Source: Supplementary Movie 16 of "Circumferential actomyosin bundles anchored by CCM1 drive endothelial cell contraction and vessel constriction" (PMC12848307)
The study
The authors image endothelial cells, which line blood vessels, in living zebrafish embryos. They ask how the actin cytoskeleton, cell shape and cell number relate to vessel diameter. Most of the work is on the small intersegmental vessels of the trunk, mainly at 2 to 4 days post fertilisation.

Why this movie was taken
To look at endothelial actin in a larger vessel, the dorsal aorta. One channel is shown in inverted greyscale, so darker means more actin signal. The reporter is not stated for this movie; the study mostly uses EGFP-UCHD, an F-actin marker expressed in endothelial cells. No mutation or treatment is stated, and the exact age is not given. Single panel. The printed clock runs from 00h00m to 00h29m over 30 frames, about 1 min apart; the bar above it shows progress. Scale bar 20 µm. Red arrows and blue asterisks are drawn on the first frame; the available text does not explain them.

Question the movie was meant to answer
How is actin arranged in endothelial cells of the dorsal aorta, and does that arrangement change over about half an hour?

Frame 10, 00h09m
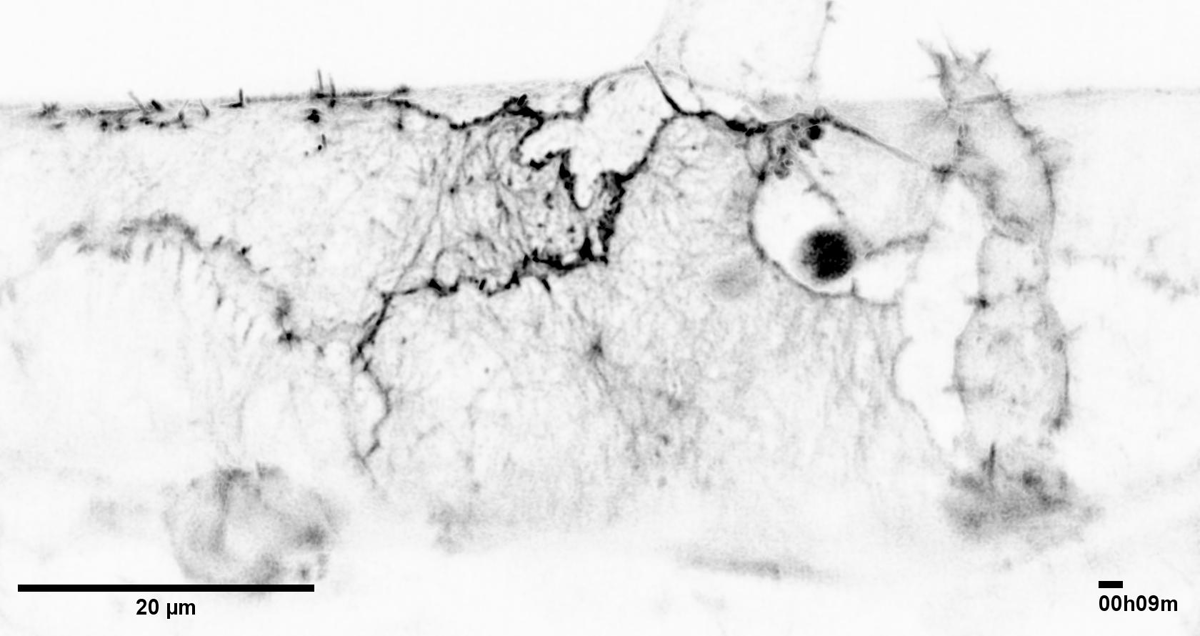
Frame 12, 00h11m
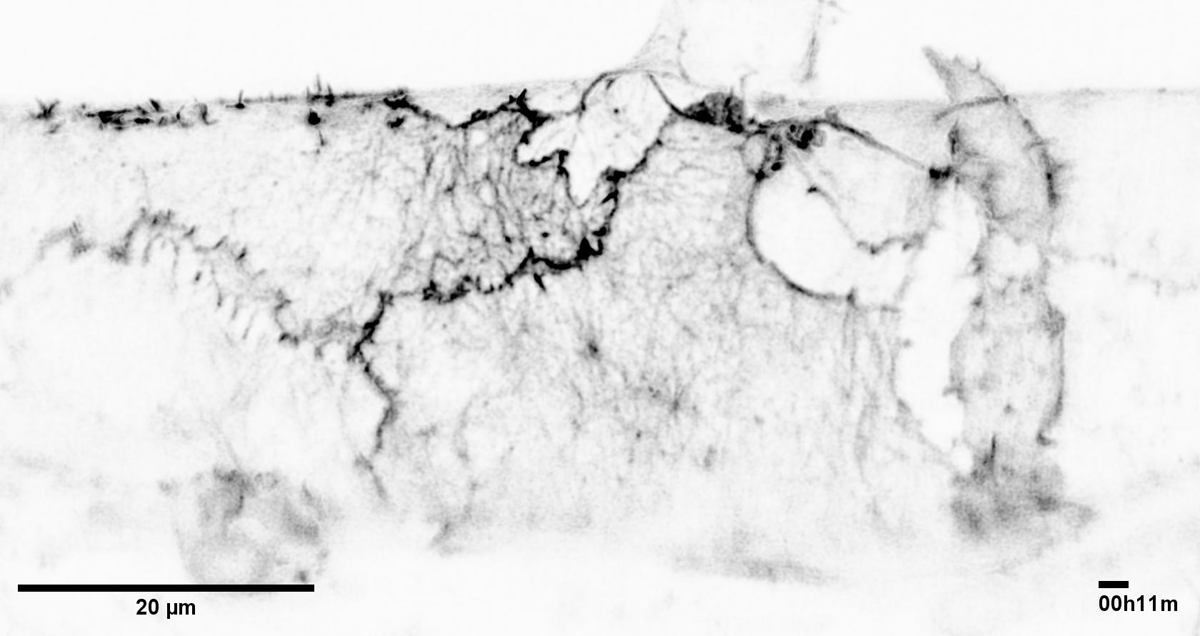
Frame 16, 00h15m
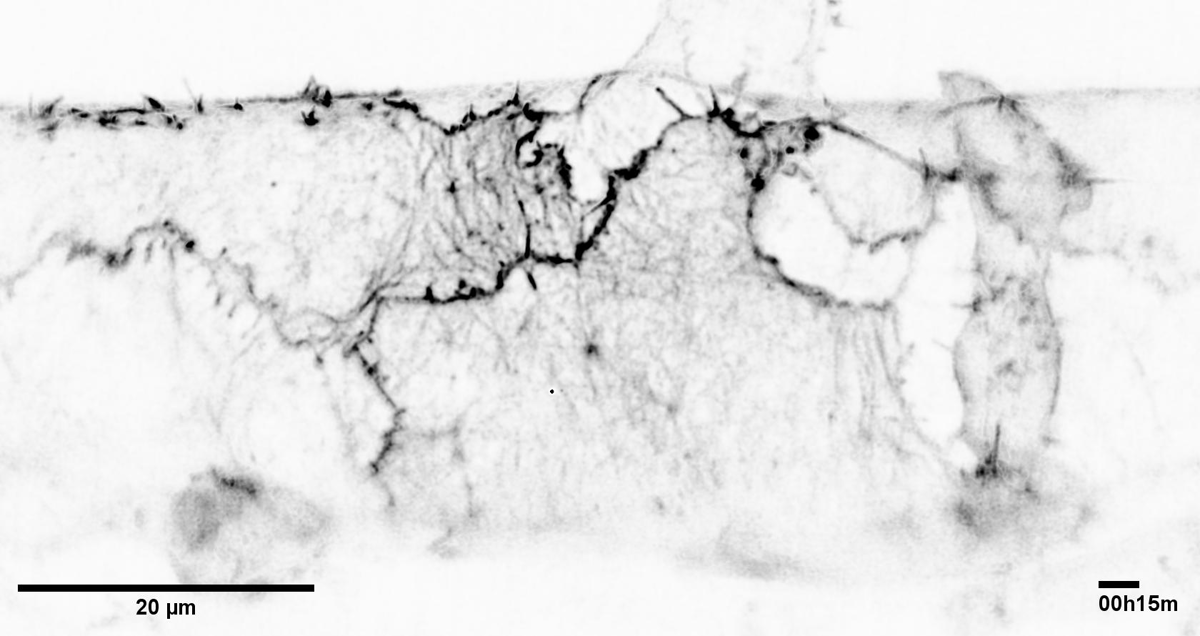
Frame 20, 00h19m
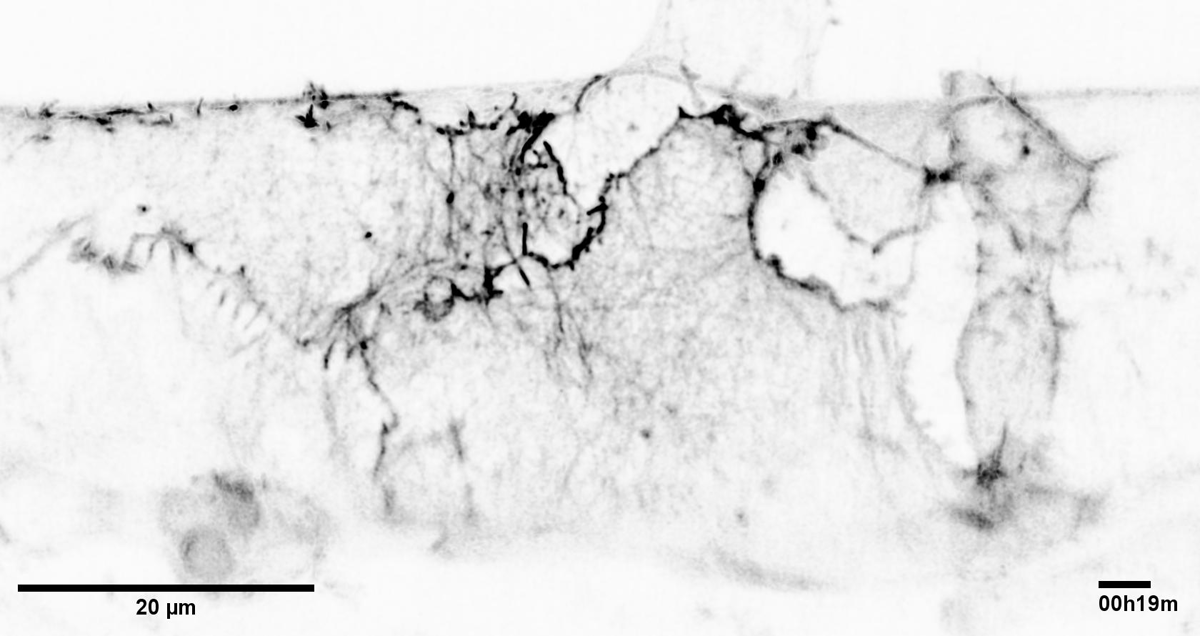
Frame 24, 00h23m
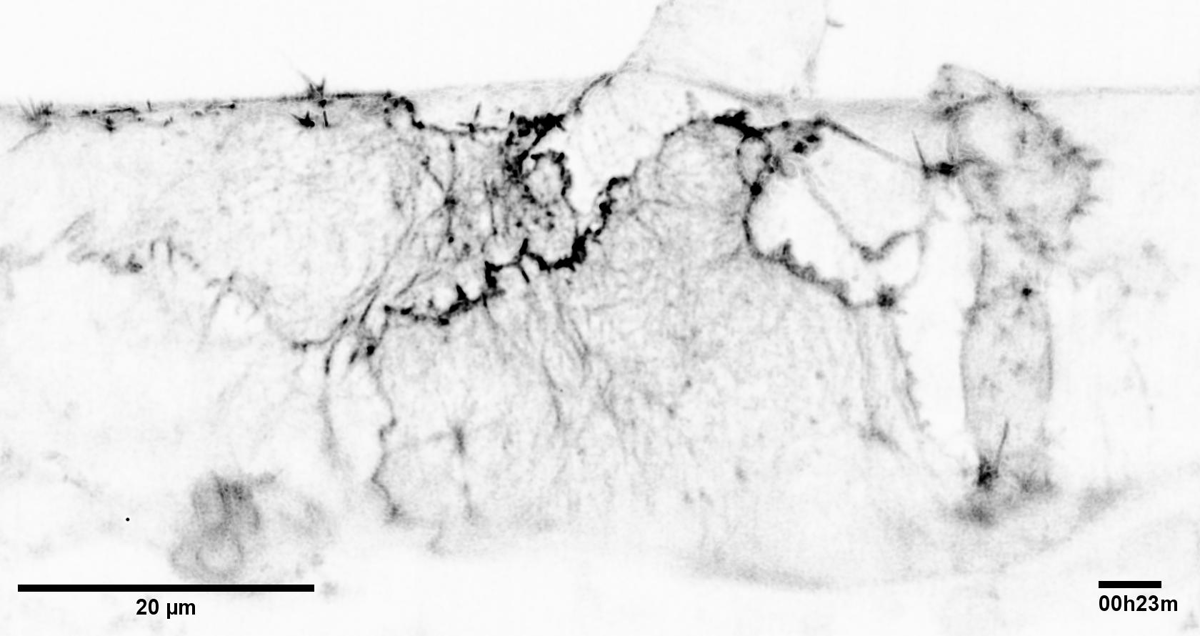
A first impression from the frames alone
One needle-like actin spike stays at the same border site for about 22 minutes, and a second grows opposite it. A short dense spike points from the border into the broad cell by about 7 min and is still at nearly the same place at 29 min. Meanwhile the border beside it loops, straightens, forms a ring and scallops. From about 12 min a second spike grows from the same point into the small cell, is longest near 15-19 min, then shortens to a stub. Filopodia and edge spikes usually last minutes, so a rod this durable straddling a border is more likely an anchored structure. It could be a perpendicular junctional finger with focal VE-cadherin, a tether left when a protrusion withdraws, or an invagination pulled from the neighbour. It may pin the border, so that the segments on either side remodel independently. The notes mention spikes lasting several minutes, not one fixed site lasting most of the movie.

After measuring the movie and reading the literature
Long-lived actin spikes along aorta cell borders
In one zebrafish aorta, a short actin rod beside a border between lining cells lasts at least 24 minutes while nearby border changes shape, but other lasting rods sit at other borders in the same movie, so this site is not special.

The border between the small actin-rich cell and the broad cell below it carries a short, dense actin rod that is one lasting structure: the ridge tracker holds it in 25 of 25 frames, from 5 to 29 min. After growing to about 1.1 um it stays 1.1-1.5 um long with nearly the same tilt, and its tip never jumps more than about 0.36 um between frames. It is not perfectly fixed: its tip creeps about 1.3 um net even after drift correction.

A second spike on the opposite side is also seen, with a different history from the first reader's. Early on the border here is a broad grey patch with two dark edges. The lower rod stands on one edge and a stub already stands on the other by about 6 min. By eye the patch then thins to one line and the two become opposed; my thickness measurement was too noisy to confirm this. The upper spike lengthens to about 2 um between 13 and 18 min and is a stub from 23 min. My ridge tracker failed on it, so this rests on simpler tracing and the images. The spikes differ in age, length and angle, so one rod through the border is unlikely.

The site is not special. Two of eight other hand-picked border spikes in this movie gave clean runs above 20 frames, and others lasted 7-13. In the second aorta movie two of three chosen spikes last all 15 frames. In the caudal vein the two spikes I could track lasted 11 and 4 frames. The opposed pair was counted at one site only. The rod does not measurably pin the border: four of nine neighbouring points moved less than the node, five more.

What the rod is made of, which cell owns it and what produced it are untested: no junction or adhesion marker, z-stack or mosaic label exists for this movie. The most economical inference, about even odds, is a junctional finger associated with a junction-based lamellipodium. Those structures are published in the 2 dpf zebrafish aorta with this reporter, and fingers across endothelial borders are published as asymmetric adherens junctions. An integrin-anchored retraction fibre remains possible, since vinculin adhesions occur in this vessel at this age.

The source paper uses the movie for circumferential bundles and asters; I found no mention of the spikes. This is a well-resolved case of a known kind. Co-imaging VE-cadherin and vinculin with mosaic labelling would decide between finger and adhesion.

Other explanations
(1) Retraction fibre or tether held by an integrin adhesion in one cell: about 25%. For: dense distal rod, thin neck, slow tip; vinculin-positive focal adhesions exist in the 2 dpf aorta. Against: an opposed partner here (1 site). Untested: vinculin. (2) Asymmetric adherens junction / cadherin finger, a tube from one cell engulfed by its neighbour: a specific form of the leading explanation, about one third of its weight; untested without VE-cadherin. (3) Ordinary slow filopodium along the neighbouring cell: about 20%. Against: near-constant length for about 20 min. (4) Overlap of unrelated structures in projection: about 5% for the lower rod; a real possibility for the pair, whose axes differ and whose bases start on opposite edges. (5) One rod straddling the border: disfavoured, since the spikes differ in age, length and angle.

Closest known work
Nearest: PMC6119192 (passages opened): JBL in the zebrafish aorta, same EGFP-UCHD line, 2 dpf; oscillating actin patches, double junctions that merge. Same: vessel, reporter, patch with two edges. Differs: the passages read do not describe a lasting rod at the edge. PMC13404086 (passages opened): asymmetric adherens junctions / cadherin fingers as double-membrane tubes, lifetimes tracked in culture, similar-looking junctions in the zebrafish cardinal vein. Differs: VE-cadherin, not aortic actin. PMC8110786 (passages opened): such lifetimes measured in HUVECs in 54 min recordings; I did not see the plotted values, so cannot say if 24 min is typical. PMC10214536 (passages opened): vinculin adhesions in the 2 dpf aorta, for the rival. PMC4947187: abstract only. PMC5680264: word search, no match. Left as new: only the opposed, unequal pair at one site.

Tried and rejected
Series of different spikes: rejected by continuous tracking, 25 of 25 frames. Uniqueness of the site: rejected. Other hand-picked spikes in Movie 16 gave runs of 25 (left1), 27 (left2), 11 (left3), 13 (left4), 7 (left5) and 11 (stub) frames; two corner runs (30, 23) start before the rods are visible (about frames 20-22) and so mix in other border structures. These seeds were chosen by eye as clear spikes, so they show that lasting spikes exist, not how common they are. Pinning: not supported. Second spike born at 12 min: corrected to about frame 7. Template correlation: discarded, null passes. Patch thickness: did not cleanly confirm narrowing. Seeds that failed: upper spike, one in Movie 18, two in Movie 17.

